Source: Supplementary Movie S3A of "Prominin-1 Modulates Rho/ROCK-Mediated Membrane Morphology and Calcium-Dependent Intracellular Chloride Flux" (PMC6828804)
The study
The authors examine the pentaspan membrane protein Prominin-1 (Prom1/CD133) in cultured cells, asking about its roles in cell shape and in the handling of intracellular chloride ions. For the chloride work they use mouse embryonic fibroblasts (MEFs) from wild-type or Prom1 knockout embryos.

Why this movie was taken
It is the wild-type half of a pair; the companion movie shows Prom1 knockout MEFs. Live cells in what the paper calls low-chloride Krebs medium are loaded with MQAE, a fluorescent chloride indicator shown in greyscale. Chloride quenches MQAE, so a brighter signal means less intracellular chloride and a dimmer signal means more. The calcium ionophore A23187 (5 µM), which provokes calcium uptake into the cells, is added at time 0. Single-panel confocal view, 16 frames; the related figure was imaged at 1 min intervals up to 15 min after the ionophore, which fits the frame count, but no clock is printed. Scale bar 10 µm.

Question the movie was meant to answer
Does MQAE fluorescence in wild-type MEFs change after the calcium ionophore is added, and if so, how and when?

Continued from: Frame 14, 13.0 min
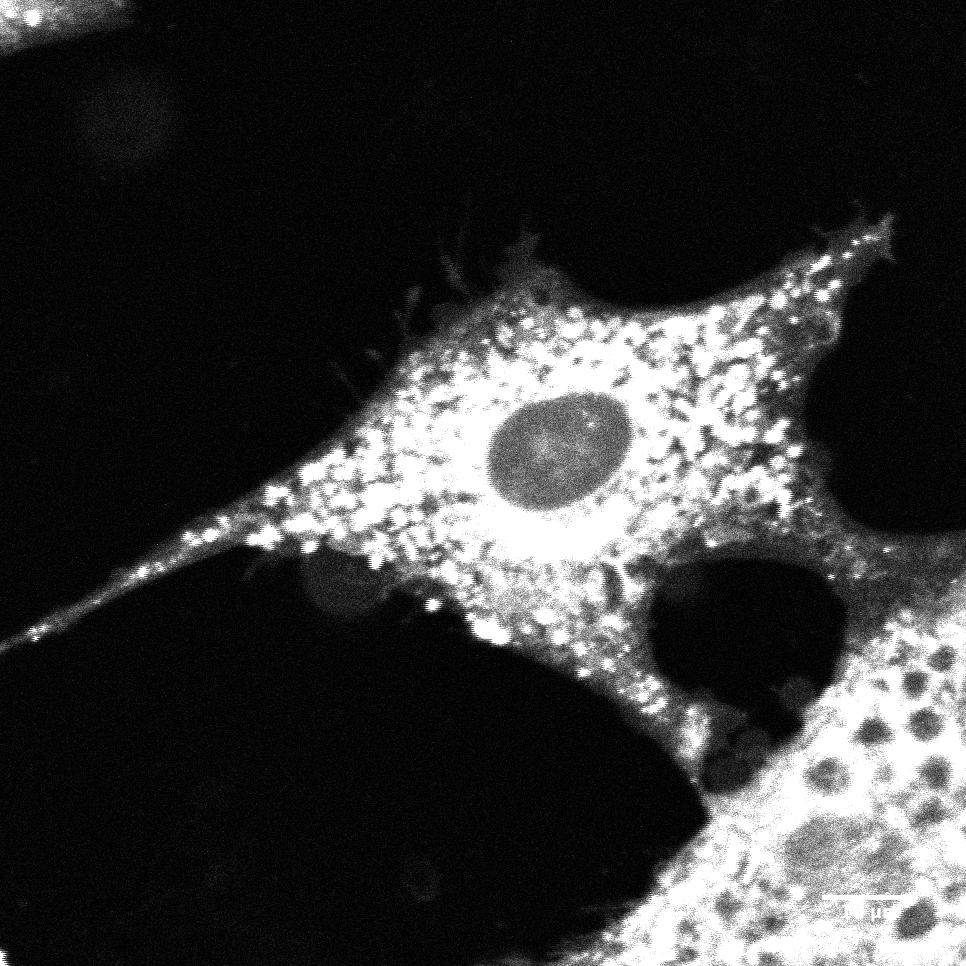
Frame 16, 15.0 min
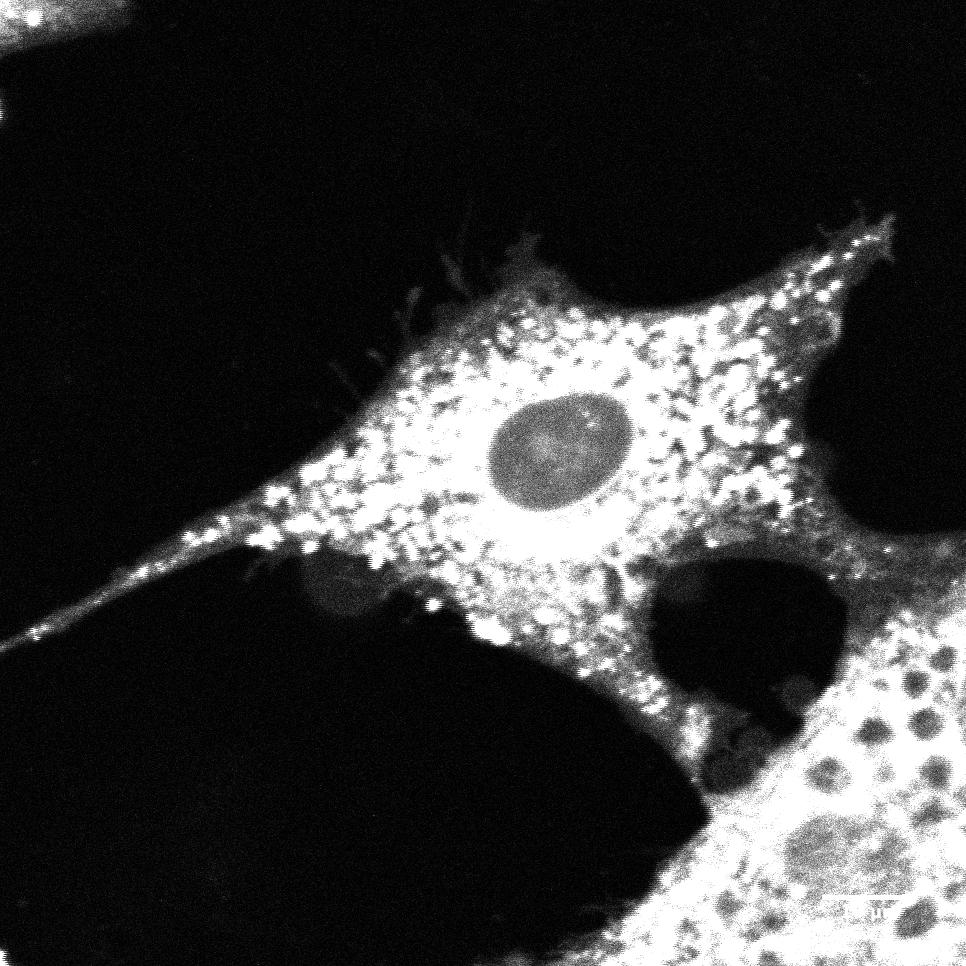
The wild-type fibroblasts show no recovery of intracellular chloride by 15 min. The central nucleus brightens a little more to 14 min and then holds, while the neighbour and its nuclear region still creep upward at both steps. The nuclear signal may be nearing a plateau, as expected when chloride approaches a new balance, but a single flat minute cannot establish that, and saturation hides most of the surrounding cytoplasm.

The large bleb keeps its size and its faint brightness, so it is neither retracting nor losing dye visibly. It remains far dimmer than the cytoplasm beside it, which fits a thin, organelle-free pocket of cytosol.

Across the movie the central nucleus brightens about 2.6-fold above background. Its trend is upward through the early minutes, when the focus moves, and smooth after 7 min, when it is stable. This is the best evidence here for calcium-triggered chloride loss, with an unresolved contribution from stray light, organelles or ionophore. Fine edge fibres, process and attachments persist, so calcium loading has not caused general detachment or gross rupture.

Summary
Fibroblasts set their chloride by balancing cotransporter loading against exit through channels and KCC-type cotransporters. In this experiment A23187 lets calcium in directly, and low-chloride medium should favour chloride exit, which would unquench MQAE. The wild-type cells begin at 0 min with modest cytoplasmic signal, a dimmer nucleus and bright perinuclear puncta. Their MQAE signal rises by 2 min. From 2 to 6 min the nucleus and thin edges keep brightening while thicker cytoplasm dims and flickers with focus, and the puncta become larger and rounder, probably as organelles swell or gather dye. A dim bleb appears at the central cell's margin by 5 min. Between 6 and 7 min both cells look abruptly brighter, largely because the focal plane rises; compared with earlier frames at similar focus, the gain is about 1.5-fold. Focus then holds and the signal climbs smoothly to 15 min in the neighbour and in both nuclei, while much cytoplasm is saturated. The large bleb persists and smaller ones beside the neighbour enlarge, probably because sustained calcium hinders cortical repair. The thin process, attachments and most dye are retained, arguing against gross membrane rupture.

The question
Yes: MQAE fluorescence rises after the ionophore in these wild-type MEFs. A first rise is present by 2 min, and the central nucleus then goes on brightening, about 2.6-fold above background by 15 min, with no recovery. The direction fits calcium-triggered chloride loss, gradual rather than in bursts.

The movie answers whether and when clearly for these few cells, but how only partly. It has no pre-ionophore or vehicle baseline, focus shifts before and at 7 min, and later saturation hides cytoplasmic change. Stray light, dye redistribution and ionophore fluorescence remain possible contributors. In the companion knockout movie, nuclear MQAE does not keep rising after 2 min, although puncta still brighten and enlarge. That is consistent with a role for Prom1, but it is one cell with its own early focus or loading change.

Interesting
First, the nucleus, which should share chloride with the cytosol, brightens gradually across the movie while the cytoplasm seems to jump at 7 min. The nucleus may therefore be the better chloride gauge, and the jump mostly optical. I am confident of the pattern, less so of how much stray light it contains. Z-stacks at lower gain, a non-fluorescent ionophore such as 4-bromo-A23187 [PMC7817837], and a genetically encoded chloride sensor in nucleus and cytosol would test this.

Second, the puncta enlarge, some of them in place, by 4 min. Because knockout puncta enlarge too, this probably does not need Prom1. Lysosomes or mitochondria may swell as calcium–proton exchange disturbs their ion gradients, though dye uptake or blur could mimic this. LysoTracker and a mitochondrial dye, with bafilomycin or cyclosporin A, would identify them.

Third, the bleb seen from 5 min is still present at 15 min, whereas blebs in other cells retract over one to two minutes [PMC4632591]. Calcium may block cortex reassembly, perhaps through calpain. I am sure it persists, unsure why. Imaging F-actin and myosin with calpain inhibition or calcium chelation would test this.

